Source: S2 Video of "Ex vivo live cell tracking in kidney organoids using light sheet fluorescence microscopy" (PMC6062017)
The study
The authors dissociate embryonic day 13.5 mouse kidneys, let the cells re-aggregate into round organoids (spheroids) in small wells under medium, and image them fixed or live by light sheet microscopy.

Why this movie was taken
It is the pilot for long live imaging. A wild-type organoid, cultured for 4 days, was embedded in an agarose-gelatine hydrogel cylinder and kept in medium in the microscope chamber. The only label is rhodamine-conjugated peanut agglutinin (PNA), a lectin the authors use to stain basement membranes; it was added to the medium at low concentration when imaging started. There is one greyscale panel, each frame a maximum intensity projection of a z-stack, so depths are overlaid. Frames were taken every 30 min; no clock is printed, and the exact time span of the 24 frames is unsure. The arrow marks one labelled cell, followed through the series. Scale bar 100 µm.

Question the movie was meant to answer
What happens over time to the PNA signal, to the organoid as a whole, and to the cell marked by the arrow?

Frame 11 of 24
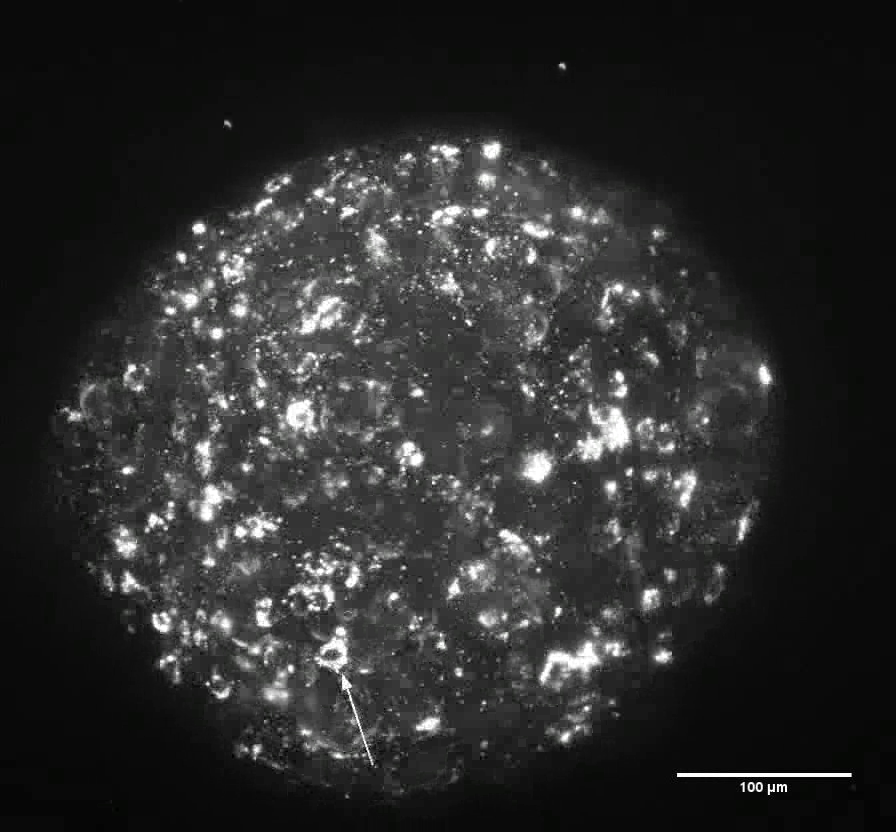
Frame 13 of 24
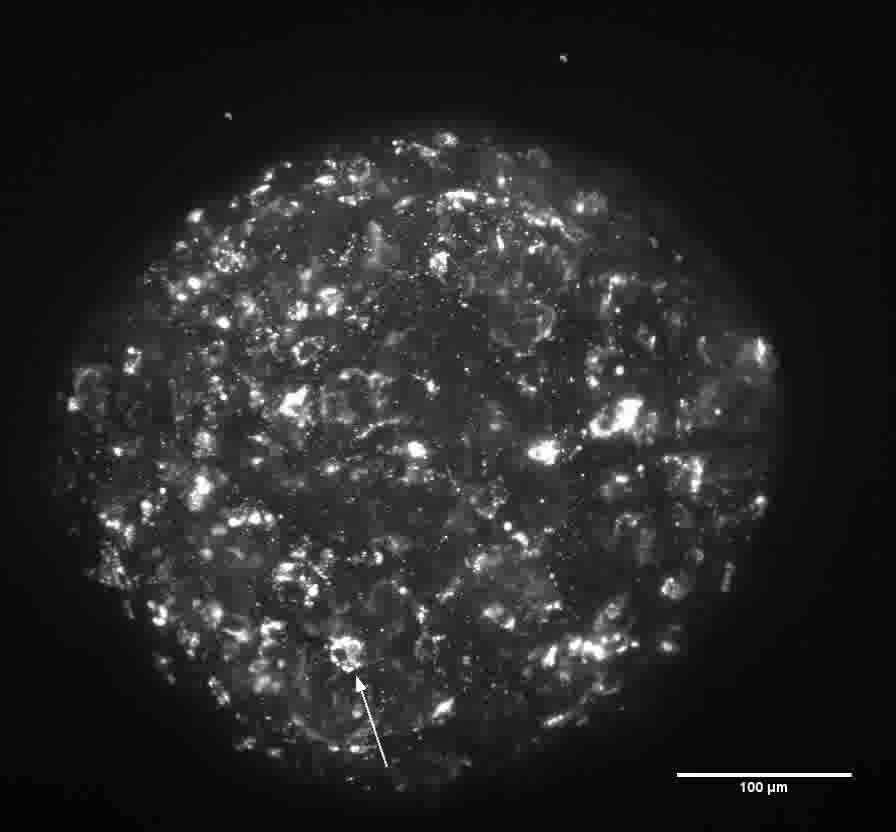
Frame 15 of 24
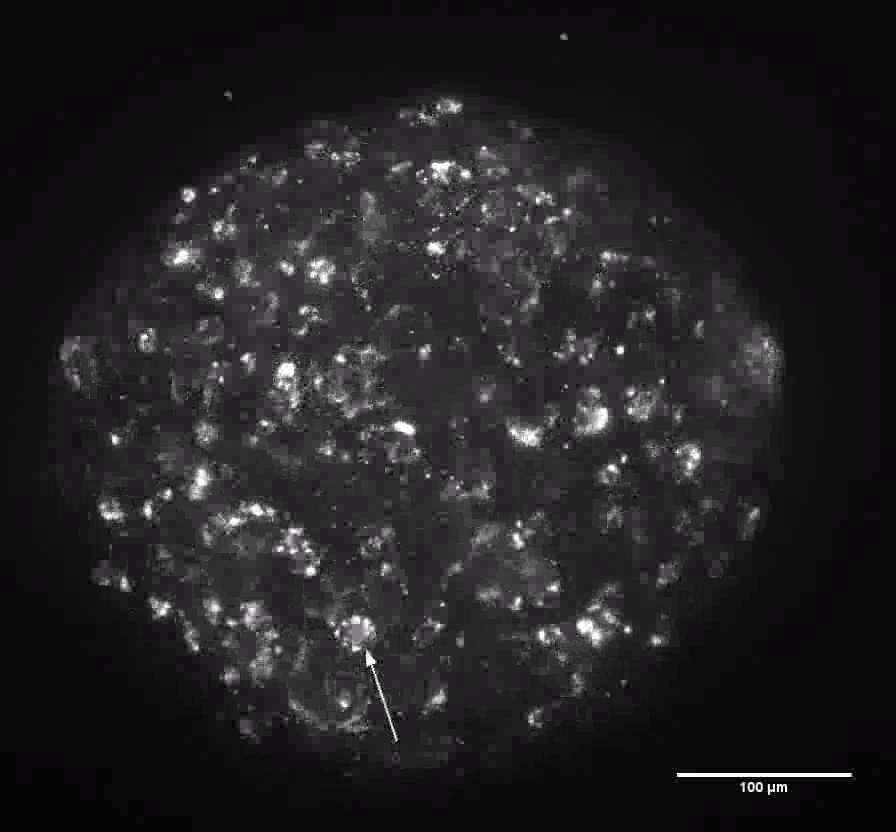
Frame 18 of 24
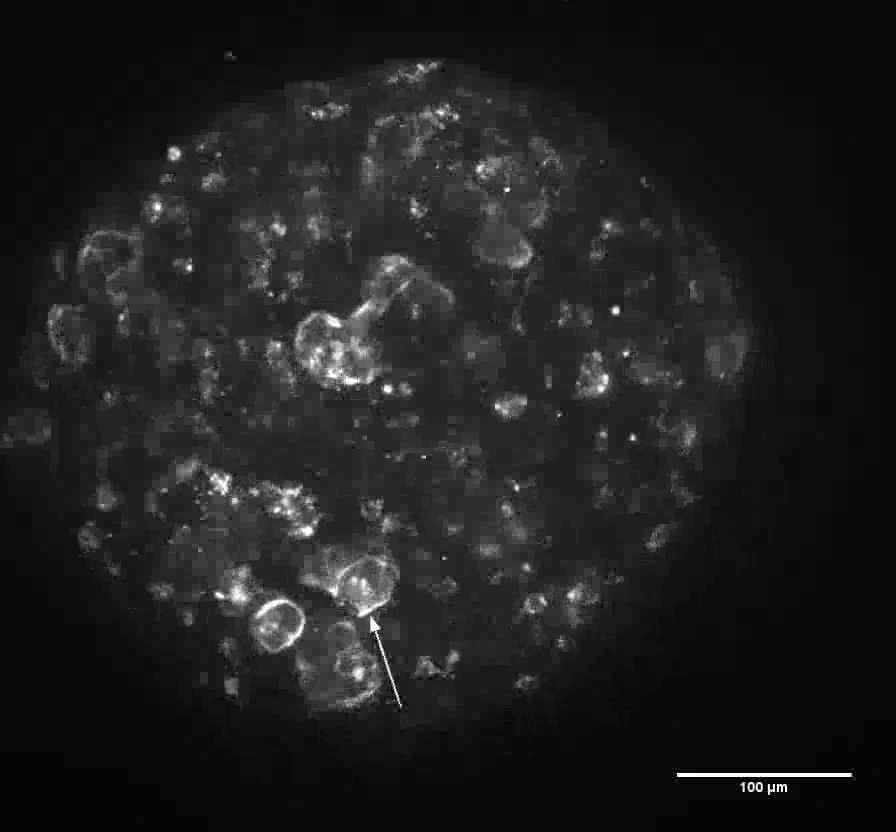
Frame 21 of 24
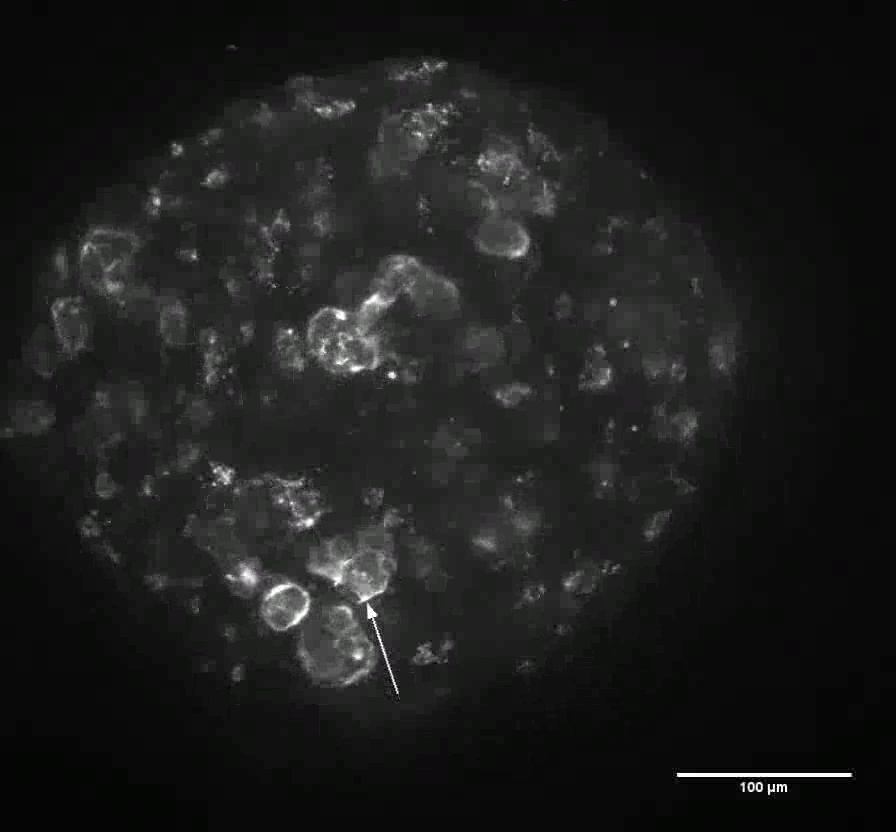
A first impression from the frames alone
PNA changes from granules to smooth boundaries within about one frame interval, at several separate sites. Seen: in frame 15 PNA is still mostly granular. In frame 16 a sharp outline surrounds the arrowed granules, a smooth ring appears beside them, and the body left of centre brightens. These strengthen by frames 17–18 while puncta and a gel particle dim. Dimming excitation or bleaching alone cannot make boundaries brighten. Established: PNA binds Gal-β1,3-GalNAc, which sialic acid can mask, and stressed or dying cells can lose surface sialic acid. Inference: candidates are lectin reaching epithelial borders after a permeability barrier opens, sudden unmasking of sugars on cell surfaces, return of endocytosed lectin to the surface, or membrane failure. Near-synchrony at separate sites suggests a shared trigger. New planes entering the stack are treated separately.

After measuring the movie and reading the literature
Outlines light up, then labelled cells nearly stop
In one mouse kidney organoid, smooth lectin-stained outlines of tubule-like bodies brightened over about an hour while the organoid slid in its gel, and one to two frames later the labelled cell clusters largely stopped moving; whether the tissue changed or the microscope simply saw new planes is untested.

What cannot be tested comes first: there are no z-stacks, death dye or permeability tracer, so the cause of this change is open, and it was seen in 1 of 1 organoid.

The observation itself holds. Between frames 15 and 18 smooth PNA outlines appear or strengthen at 3 of 3 named sites. By mask, 4 of 6 bodies rise at 15 to 16 and 2 lag, though the masks come from frame 18 and favour it. A registration-free filter, run on two bodies, is clear for the ring (at most 25.6 before, 52 then 85 after) and modest for the arrowed body. Background and gel particles are steady across the step, so gain did not jump. The rise takes 1 to 1.5 hours, and faint arcs exist earlier, most clearly in S7 at 4 to 7 h.

Two further events lie close in time. The gel and organoid slide upward, fastest (about 12 um) at exactly 15 to 16, with local deformation. Then clusters away from the bright bodies nearly stop moving relative to one another: over three intervals 8-10 px before, 12-15 px during, 2-4 px after. Dimmed, coarsened early frames still read 8-10 px. The drop comes one to two frames after the outlines begin, so arrest cannot be shown to cause them. S7 agrees by eye: the field rearranges from 2.5 to 7 h, then keeps its geometry to 13 h.

The other movies, two independent pre-stained organoids, show boundaries from near the start and no step in motion (2 of 2 measured). They are not matched controls; one S3 ring makes a smaller jump.

I cannot separate two readings. One is a change in the state of this preparation, such as loss of viability or barrier; the other is new planes or a better light path as the organoid slid. Late haze does not help, since early frames were as bright. Gradual diffusion, the authors' view, contributes, but fading puncta cannot raise outline contrast. Desialylation can raise PNA binding in other cells and is untested here.

The paper reports gradual penetration, structures after 4 h and integration at 8.5 h. The passages read omit the slide and the motion drop. The modest lesson, an inference, is that the integration time falls inside a disturbance of the whole sample and needs the z-stacks before it is read as cell behaviour.

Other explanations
1. New planes or a better light path as the organoid slid or rolled (about 35%, not separable from the leading reading). For: peak slide at exactly 15->16, deformation, pre-existing arcs; the motion drop could then reflect a different, deeper set of clusters. Against: gel-particle peaks steady; arrowed granules and the granular body left of centre appear to persist in place; puncta fall without a step.
2. Gradual PNA diffusion plus fading puncta, the authors' view (about 25%). For: arcs from 4 h, ten-fold loss of puncta. Against: ring contrast itself more than doubles in one frame, which fading cannot do; but only one body shows this cleanly.
3. Desialylation exposing Gal-GalNAc (about 3%): possible in other cells, untested here.
4. Return of endocytosed lectin (about 2%): transfer not tracked.
5. Gain or display change: rejected as sole cause.

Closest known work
PMC6062017 (opened, source) is nearest: same movie, gradual penetration, structures appearing. Left as new: timing of the outline rise against the gel slide, and the later motion drop, in one organoid. PMC5458330 (opened, PNA passages): neuraminidase raised PNA binding to PC12 cells 6-fold; shows unmasking is possible, but other cells and no time-lapse. PMC7518295 (not opened, abstract only): claudin removal in embryonic kidney explants, about barriers. PMC13328156 (not opened, abstract only): phototoxicity in follicle imaging. Eight searches returned no other report of sudden PNA outline staining with motion arrest; this is a limited search.

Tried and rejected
First bead-tracking run printed nothing, rerun. The frame-18 mask fails after frame 18 as registration is lost, and is biased towards frame 18 before it. The ring filter gives up to 25.6 on clutter and is weak for the arrowed body. Low contrast and block coding were rejected as causes of the motion drop, but inter-frame prediction was not simulated. Deformation at 14->16 inflates apparent motion, so cell motion in those intervals cannot be separated from it. Thresholded area touched the crop limit and was unusable. Measurements against my reading: motion falls after outline onset, not before; late haze not above early haze; 2 of 6 bodies lag; S3 motion also declines, gradually, 4.8 to 2.7 px over three intervals; an S3 ring shows a smaller jump and an S5 body dims 91 to 75.

